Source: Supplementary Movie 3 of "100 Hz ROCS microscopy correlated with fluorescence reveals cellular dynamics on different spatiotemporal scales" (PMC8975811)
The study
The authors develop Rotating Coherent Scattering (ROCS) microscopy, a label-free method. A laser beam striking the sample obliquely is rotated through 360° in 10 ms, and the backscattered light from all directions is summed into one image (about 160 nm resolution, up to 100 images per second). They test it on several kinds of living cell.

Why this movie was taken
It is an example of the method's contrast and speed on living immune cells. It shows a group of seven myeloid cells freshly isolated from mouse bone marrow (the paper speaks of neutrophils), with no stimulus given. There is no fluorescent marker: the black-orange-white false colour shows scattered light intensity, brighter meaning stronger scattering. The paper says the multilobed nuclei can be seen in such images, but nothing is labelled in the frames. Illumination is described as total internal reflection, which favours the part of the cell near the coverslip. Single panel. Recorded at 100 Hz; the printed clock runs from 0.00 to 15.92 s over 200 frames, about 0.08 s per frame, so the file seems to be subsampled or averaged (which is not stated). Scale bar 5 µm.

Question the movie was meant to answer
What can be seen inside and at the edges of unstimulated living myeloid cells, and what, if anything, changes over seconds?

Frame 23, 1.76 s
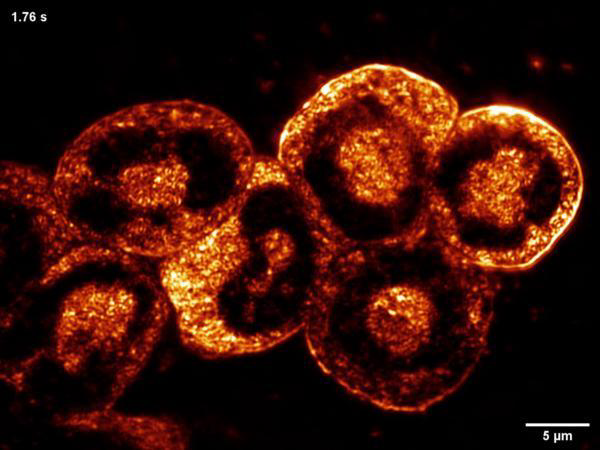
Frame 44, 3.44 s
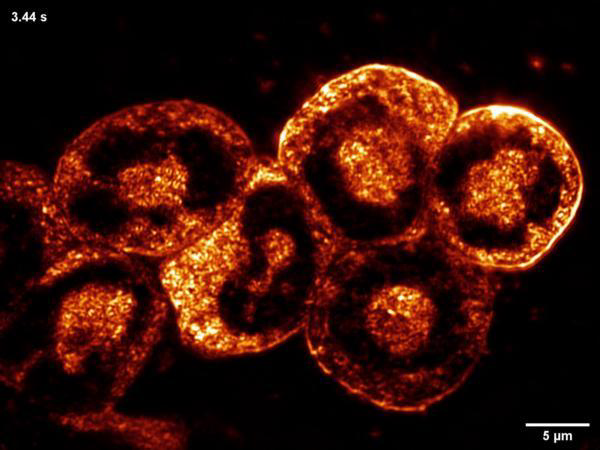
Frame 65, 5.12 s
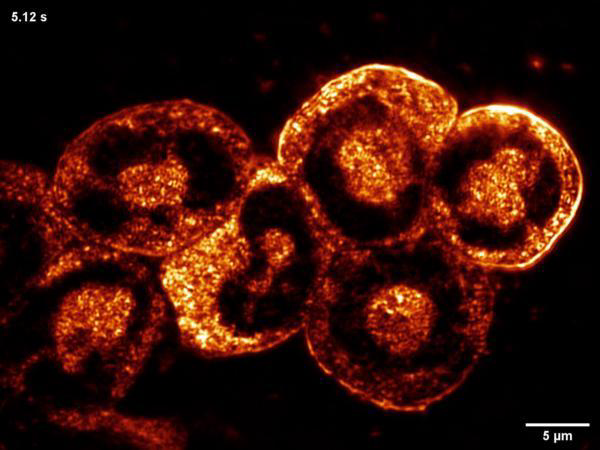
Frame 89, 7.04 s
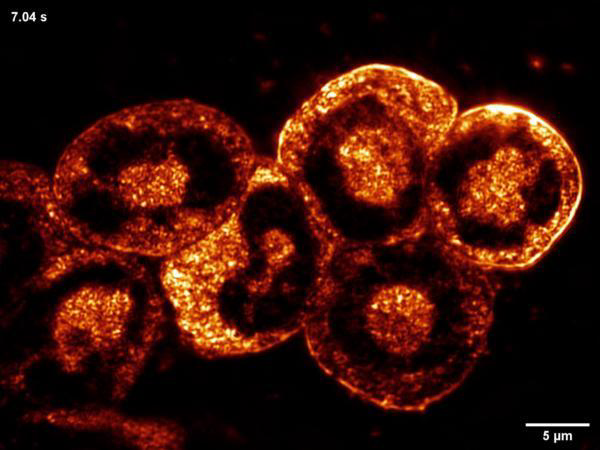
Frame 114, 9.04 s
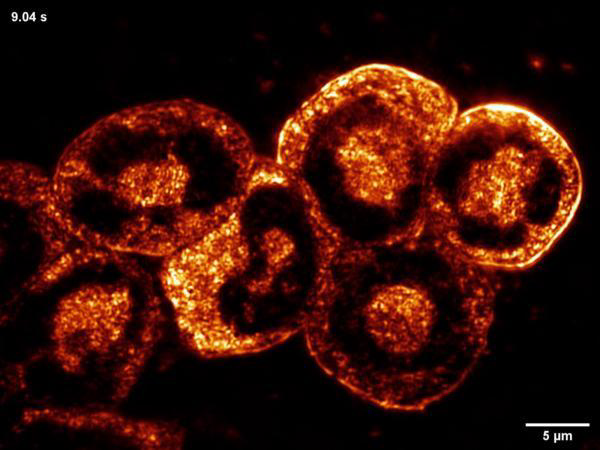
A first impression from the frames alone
A thin granular strip lengthens several micrometres, much faster than the cell body beside it moves. Seen: the strip begins as a short, broad patch, becomes narrower and crisper, and extends by more than 4 µm until it reaches the limit of the field. Between 5.12 and 7.04 s it gains about 1.5-2 µm, roughly 0.7-1 µm/s. It finally arches around the edge cell's dark region. Inference: it may be the edge cell's own outer cytoplasm or a lamella spreading on the glass, a protrusion of a cell outside the field, or an existing sheet settling into the illuminated layer, where lateral spread of contact can look very fast. If it belongs to the edge cell, this unstimulated cell is probably spreading, and its retreat from the group could be the rear side of that process.

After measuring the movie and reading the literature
Grains drift forward as a cell strip lengthens
At the corner of one movie, a thin strip of a resting mouse white blood cell grew about 5 micrometres in 14 seconds, at the usual speed of a neutrophil protrusion, and its grains drifted the same way while its rear dimmed, so it probably grew by its contents moving along it and not by an existing sheet coming into view.

One strip in one movie is the whole sample. Tests that would decide its owner, its height above the glass and its mechanism (membrane and nuclear dyes, a wider field, two depths) cannot be run here.

In the lower-left corner, beyond the partly visible edge cell, a dim granular strip lengthens, as the first reader saw. Its tip travels about 5.2 µm in 13.6 s before leaving the field, at 0.21 µm/s early and 0.67-0.90 µm/s between frames 65 and 88. The gain in that interval is 0.9-1.4 µm, a little below the stated 1.5-2. The edge cell's core moves about 0.17 µm, and the field drifts by less than a pixel. The thin part does not narrow; the broad right end tilts out of view.

The reader asked whether grains travel or only the tip advances. Grains drift toward the tip in 16 of 16 window-blocks without static removal (median 0.17-0.21 µm/s) and in 15-16 of 16 with it (0.31-0.34). Forty control bands over the other cells centre on zero, and an imposed shift is recovered. The strip's brightness and bright area stay nearly constant while its left gains and its right loses. Its rear end moves left about 1 µm.

Some measurements cut the other way. Grain drift is slower than the tip at its fastest, so part of that burst may be material entering the illuminated layer. The weakest drift values overlap the tail of poorly correlated control bands. Long lags are unstable. Some of the right-hand loss may be exit below the field. The displayed values are colour-mapped and compressed.

On balance, granular cytoplasm moving forward along this strip is likely (about 70%). A sheet merely settling fits less well, since it should add light and area. The proposed lamella is unlikely, because flat lamellipodia are said to be invisible in this method. The owner is open: the strip reaches past the edge cell and curves round a dark body below, yet touches the edge cell's wall at the start and its left margin at the end. The suggested link to the edge cell's retreat from the group is therefore untested, as is any claim of activation.

The paper mentions only lobed nuclei and high internal dynamics; in Fig. 2a an inset covers this corner. Movie 2 has no such strip. The nearest paper opened reports neutrophil pseudopods at 0.75 µm/s that fill with cytoplasm. What remains new is one label-free view of the grains moving with such an advance.

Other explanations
1) Existing sheet settling into the illuminated layer, or a tilting body (about 12%). For: faint specks ahead of the tip at 0 s; peak tip speed exceeds grain drift; a tilt could dim one end and brighten the other. Against: plain settling would add light and area, but both are constant, and grains drift in all windows, including those far from the tip.
2) A dark, possibly nuclear, body moving aside and cytoplasm filling the space (about 12%; compatible with flow). For: dark bodies flank the strip at the end. Against: no such edge was tracked; the comparison with other dark zones was inconclusive.
3) Thin lamella of the edge cell spreading on glass, its retreat from the group being the rear (about 5%). For: contact with its wall at the start; small leftward edge-cell shift. Against: flat lamellipodia are said to stay invisible in ROCS, the strip is granular, and its retreating rear lies outside the edge cell.
4) Drift, focus, saturation or compression (about 1%). Against: checks.

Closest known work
PMC7725310 (opened), nearest: about 4000 pseudopods, including 150 from neutrophils at 0.75 µm/s, 3.3 µm, 5.1 s; describes extension and filling with cytoplasm. Same: speed and filling. Differs: follows tips, not grains or scatter; our advance is longer (over 13 s, cut by the field). Left as new: only a label-free, near-coverslip view of grains drifting with such an advance, in one event.
PMC4964612 (opened): earlier ROCS paper, J774 periphery; no neutrophil or granule match.
PMC6250837 (opened): neutrophil nuclear lobes deforming in constrictions; bears on rival 2 only.
PMC5614560 (opened; keyword search without match): lamellar protrusions of HL-60 cells, abstract only used.
PMC5155589 (abstract only): locomotion contributes to granule motion in Acanthamoeba; different organism.

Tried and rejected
Unfiltered short-lag correlation: mostly zero shift. Lags of 9 or more frames: unstable. First five control bands were bright and slow, so they were replaced by 40 bands including dim ones. Tip at threshold 120 failed. Using darkness below the strip to decide ownership was inconclusive, as some reference boxes held bright cytoplasm. Narrowing of the thin part not upheld. 'Fastest near the tip', stated in the first draft, is dropped as not tested. Searches in checks found no closer case.

